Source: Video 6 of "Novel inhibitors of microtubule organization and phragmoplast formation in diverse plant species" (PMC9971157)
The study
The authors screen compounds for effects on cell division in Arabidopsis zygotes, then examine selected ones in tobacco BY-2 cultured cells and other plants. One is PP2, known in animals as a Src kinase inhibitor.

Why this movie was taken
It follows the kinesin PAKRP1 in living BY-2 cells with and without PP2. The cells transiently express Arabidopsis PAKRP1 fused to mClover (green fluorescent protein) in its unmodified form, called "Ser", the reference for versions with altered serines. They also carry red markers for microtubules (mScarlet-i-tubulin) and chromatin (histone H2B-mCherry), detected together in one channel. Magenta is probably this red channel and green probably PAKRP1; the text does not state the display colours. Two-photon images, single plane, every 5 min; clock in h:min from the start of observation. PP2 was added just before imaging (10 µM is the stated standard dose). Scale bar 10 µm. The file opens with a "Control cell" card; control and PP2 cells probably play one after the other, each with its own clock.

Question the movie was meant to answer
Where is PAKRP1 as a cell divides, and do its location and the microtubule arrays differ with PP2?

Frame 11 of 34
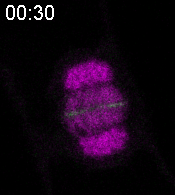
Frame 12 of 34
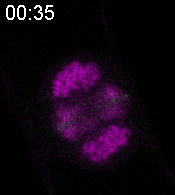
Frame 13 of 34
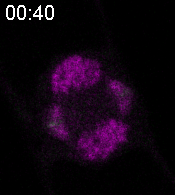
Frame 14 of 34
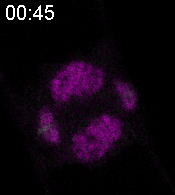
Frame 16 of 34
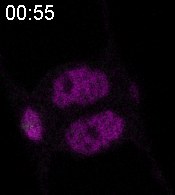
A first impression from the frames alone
The phragmoplast and nuclei turn together as the barrel becomes a ring, bringing the division plane closer to perpendicular to the side walls. Frames show the PAKRP1 line and the axis joining the daughter sets turn by roughly 15 degrees between 0:30 and 0:35. The faint side walls run obliquely, by eye about 25 degrees off the initial image vertical, so the turn brings an oblique plane nearly transverse to the cell axis. It then relaxes by several degrees as one margin ends. Phragmoplast guidance toward a cortical division site is established; inference is that this is a corrective rotation triggered when the expanding edge begins to sense the cortex. The PP2 cell, lacking a phragmoplast, keeps a nearly constant axis.

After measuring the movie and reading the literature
A tilted dividing plant cell straightens its plate
In 2 of 4 untreated tobacco cells measured, the half-built partition and both daughter nuclei swing together (by about 14 and 42 degrees, in opposite directions) so that the new wall ends nearly square across the cell, a correction already described in these cells in 2005.

What could not be tested comes first: there is no division-site marker, no 3D stack, too few cells to relate initial tilt to turn, and no clearly misaligned cell without a phragmoplast.

A tobacco BY-2 cell normally lays its new wall straight across the cell. The control cell of Video 6 lies tilted in the image, its side walls leaning 20-23°, so a square partition should tilt about 22°. At metaphase the chromosome plate tilts only 3-9°, and at 0:30 the PAKRP1 line tilts 11.9°. By 0:35 it tilts 26.5°, and the chromatin axis, measured in the other channel, moves from 13.2° to 26.6°. Wall fits change by under 2° across this step, so the cell did not rotate. The plate passes transverse by about 4° and relaxes to 18.2°. The first reader's observation holds.

In the Video 7 control the walls lean the other way and the plate swings the other way: 28.2, 10.3, -10.1, -14.1, -12.9°, ending near an estimated transverse of -13°. Video 4 is already nearly aligned and shows no net correction; Video 5 drifts weakly and not steadily. That makes 2 clear swings in 4 control cells. Some measurements speak against a purely corrective reading: Video 7 first turned away from transverse between metaphase (8.6°) and early telophase (28°), and its nuclear axis later drifts back to +7 to +13°.

The suggested trigger is not supported as edge contact in one turning cell and undecided in the other. In Video 7, 18° of turn was complete with both visible margins more than 5 µm from the walls, and about 38 of 42° with both at least 2.4 µm away. In Video 6 one margin was already 2.7 µm from a wall. Contact outside the single plane remains possible. Force and cause are untested.

The PP2 cell keeps its axis between -7.6 and -12.6°, but its walls are curved and nearly vertical, so there was little to correct.

The source paper does not discuss the turn. Figure S8 prints both cells with the changing tilt unlabelled; Figure 3B shows the aligned cell. The event is known: a 2005 study including BY-2 cells states that cytokinesis often begins with tilted spindles and that the tilt is corrected as it proceeds (PMC1087477). Myosin VIII and actin are also implicated in guidance. What is left is the edge-gap timing, from two cells sampled every 5 min. I score this as a known phenomenon.

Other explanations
(1) Whole sample or cell rotation: all wall fits change by under 2° across the step versus 14° for the plate; excluded. (2) Tilt through the focal plane of a single-plane movie: may add to the apparent turn; nuclear separation changes only from 65.7 to 72.1 px in main and 79.0 to 78.1 to 77.8 px in V7 during the turn, and both channels agree, so unlikely to be all of it; 0.1. (3) Wobble unrelated to the walls: opposite turns with a shared endpoint speak against it, but n=2; and V7 first moved away from transverse (8.6° at metaphase to 28° at 0:15), the main plate passes transverse by about 4°, and V5 is non-monotonic; 0.15. (4) One margin tethered by contact drags the apparatus: possible in main (right gap 2.7 to 1.0 µm), disfavoured in V7 in this plane; a mechanism within tilt-correction, untested. (5) Phragmoplast required for the turn: untested, since the PP2 cells were not clearly misaligned (main) or not measurable (V5 PP2, by eye only).

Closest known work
Nearest: PMC1087477 (opened). Microtubule plus-end imaging including BY-2 cells; says cytokinesis often begins with tilted spindles, that the tilt is corrected during cytokinesis, and proposes that endoplasmic microtubules from the former spindle poles reaching the cortex do it (Fig 5N-O). Same: event, direction, cell system. Differs: the passages read give no angle-versus-edge-gap time course and no PAKRP1. Left as new: only that timing, from two cells. PMC4171706 (opened, passages): myosin VIII and actin guide the phragmoplast in moss and tobacco; final plate angles measured. PMC4410512 (opened, passages): review, actin disruption gives misoriented spindles and oblique plates. PMC12516131 (opened by keyword, only an unrelated match; its abstract says POK1/POK2 align the phragmoplast). PMC2490694 (opened, no match). PMC6959978 (abstract only): telophase correction in mouse epidermis. PMC9072379 (abstract only): spindle motility in a moss tpx2 mutant.

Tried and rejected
Whole-phragmoplast ellipse orientation was useless for short barrels (early V4/V5 frames). PAKRP1 line fits fail once one margin disappears (main 0:55-1:00: -43.7 and 4.4°), before the line forms (V7 0:10: -19.4°), and in V7 after 0:40; not used. Nuclear axes stop reporting the plate late: V7 returns to +7 to +13° after 0:35 while the plate margins had reached the walls, and the main cell falls back to 16-18.5°. V5 PP2 inspected by eye only. V3 too low in magnification. PP2 cells in main and V7 kept their axis within about 5° and 9°, not a fair test of phragmoplast dependence. PMC10118269 was not in the open collection.

